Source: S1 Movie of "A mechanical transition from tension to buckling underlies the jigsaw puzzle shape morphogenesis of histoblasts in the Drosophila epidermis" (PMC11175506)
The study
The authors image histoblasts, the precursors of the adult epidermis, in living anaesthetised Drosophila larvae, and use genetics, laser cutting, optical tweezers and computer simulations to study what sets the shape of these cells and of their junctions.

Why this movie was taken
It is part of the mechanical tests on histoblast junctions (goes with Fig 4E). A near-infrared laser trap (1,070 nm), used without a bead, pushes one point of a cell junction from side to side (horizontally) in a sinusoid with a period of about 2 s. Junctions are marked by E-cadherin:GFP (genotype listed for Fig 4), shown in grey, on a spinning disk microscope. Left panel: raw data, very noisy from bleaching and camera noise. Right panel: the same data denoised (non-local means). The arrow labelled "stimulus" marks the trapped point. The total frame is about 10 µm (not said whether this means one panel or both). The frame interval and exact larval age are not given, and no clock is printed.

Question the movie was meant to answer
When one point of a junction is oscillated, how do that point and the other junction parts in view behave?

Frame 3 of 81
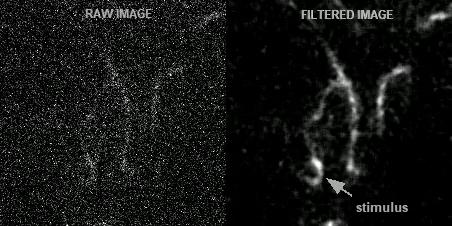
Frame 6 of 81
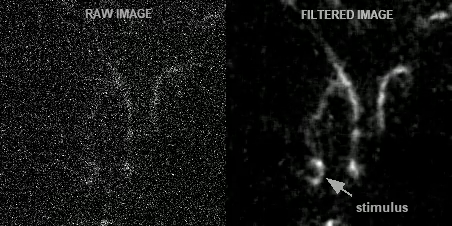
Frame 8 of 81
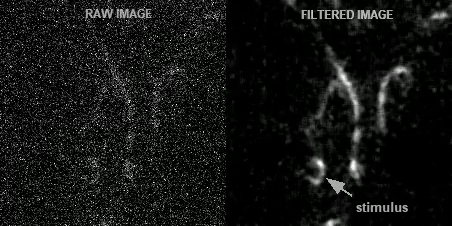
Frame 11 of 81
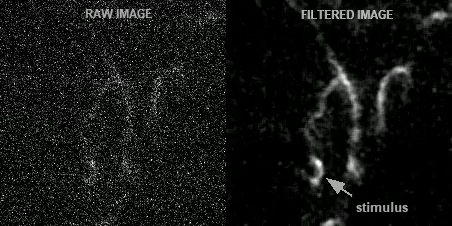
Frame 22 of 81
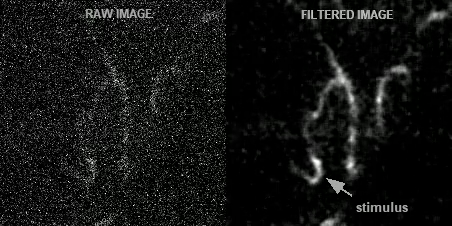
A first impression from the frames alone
The untrapped facing junction swings at least as far as the trapped one, with no resolvable delay. Seen: the hook and the lower opposite branch lean and return together in every cycle (toward the opposite side near frames 8, 18, 28, 58, 78; away near 23, 33, 53, 73), and the gap between them stays nearly constant. My earlier notes put the facing branch at 1.0 to 1.25 times the hook's swing, while the vertex and separate contact move about half as far or less. Inference: a push spreading passively from the hook should weaken with distance, so a ratio at or above one is odd. Either the narrow piece of cell between the branches moves as a block, or the trap holds something inside it (organelle, vesicle) rather than the junction, or the facing branch is softer or less anchored. Each possibility changes what the deflection says about junction tension.

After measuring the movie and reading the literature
Pushing one cell edge moves the opposite edge
In one fly skin precursor cell, when a laser rocks one cell edge from side to side, the edge across the cell rocks in step by about the same amount, and a stretch slightly higher on that far edge moves about half as much again; the paper already reports that the far edge moves most.

What cannot be tested comes first: the files do not contain the trap position, a laser-off control or an organelle marker. The motion below is measured; its cause is not. It concerns one histoblast in one movie.

Histoblasts are precursors of the adult fly skin. A laser rocks one point of a junction, the "hook", through eight cycles. The first reader noticed that the facing branch across the cell swings at least as far. Fits to the raw data confirm near equality: the facing end moves 0.97 times as far as the hook (0.88-1.06), and 1.07 (1.00-1.18) in the denoised panel, without lag. It exceeds the hook in 2 of 8 raw cycles and 6 of 8 denoised cycles, so "as far as" is right and "farther" at that end is not established.

Higher on the same branch (rows 138-154) the swing is 1.46 times the hook's (1.33-1.67) and exceeds it in 8 of 8 cycles in both panels. An earlier count gave 5 and 4 of 8, but that method produced impossible positions and was replaced. Thirty injections of equal motion gave ratios of 0.79-1.24, so the excess is not fitting bias, although its exact size is uncertain. Motion falls away from this stretch, and the top-right contact stays at noise, which argues against whole-frame shaking and a rigid block. Brightness varies by 9-12% with the cycle, so some focus change may contribute.

A passive, slowly driven material pushed only at the hook should not move more elsewhere (inference). My preferred reading is elastic coupling across the cell with the push spread toward the facing branch. A trapped internal object, or a softer facing branch, remains possible.

The core finding is already published. The paper says point 2, this facing branch, oscillates most strongly and in phase, and proposes coupling through the cell medium, probably the apical cortex; Fig 4F-H shows it. It gives no amplitudes.

S5 Fig and the text say that an embryo junction shows no propagation. In the one embryo movie, the opposite junction moves 0.62-0.81 pixels against 2.22 at the trapped point, in step. All three stretches of it exceed all 18 control frequencies; the upper vertex does not, and three of three far junctions are at noise. A broad average reversed the ratio, because it diluted the local peak. The embryo thus transmits weakly, at about 0.3 against 1 in the histoblast: a caution from one movie each, not a new principle.

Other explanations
1. Trapped internal object (vesicle, nucleus edge) or cytoplasm dragging both walls: about 20%. For: off-hook maximum, synchrony. Against: no object is visible; only E-cadherin is marked. Untested.
2. Hook truly is the driven point, with a softer or less anchored facing branch: about 20%. For: the authors' marking. Against: softness alone does not easily lift a far point above the driven one (inference).
3. Out-of-plane tilt or focus change inflating the swing at rows 138-154: about 5%. For: 9-12% brightness modulation. Against: similar modulation at the hook and facing end, which do not show the excess.
4. Rigid block: under 5%. Against: 2.5 px at facing rows 144-152, 1.5 near its end, 0.8-1.2 on the L branch.
5. Whole-frame vibration or denoising artefact: under 3%. Against: graded motion in raw data, top-right contact at noise.

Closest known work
PMC11175506 (source; main text and figures opened): same movie and same result, opposite branch strongest and in phase. Left as new: the numbers, near equality at the facing end, the maximum higher up (1 cell), and weak transmission in S2.
PMC7033729 (passages opened): bead-free laser deflection of chick epiblast junctions in a single sweep, used for tension; in the passages read, no far-side junction response was measured.
The source's references 41 and 42 on junction tweezing were not found in the open collection (a guessed id was unavailable), so whether they already plot decay with distance is unchecked.

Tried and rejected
Raw template tracking gave swings about 40% larger than denoised; I moved to profile fits. A single injection run recovered 1.44-1.81 px for 1.65, so it was repeated 30 times.
A first per-cycle count using independent per-frame centres gave 5 of 8 (raw) and 4 of 8 (denoised) cycles with rows 138-154 above the hook, and 7 of 8 and 6 of 8 for the facing end. Its values were implausible (-7.7 to +7.5 px, negative hook swings in the clean panel where a check shows clear motion), so I discarded it and refitted each cycle as a unit: 8 of 8 in both panels, facing end 2 of 8 raw and 6 of 8 denoised. I chose the second method after seeing the first fail.
S2 template tracking was poor because of drift. A broad S2 lock-in, averaging over the trapped junction, gave 0.51 px there against 0.73 opposite, a ratio above 1; local fits gave 2.22 against 0.62-0.81.
The S2 upper vertex is not secure: one of 18 control frequencies exceeded it.
Rigid block and whole-frame jitter rejected. The 6 degree raw phase lead was not kept, since the denoised panel lacks it.

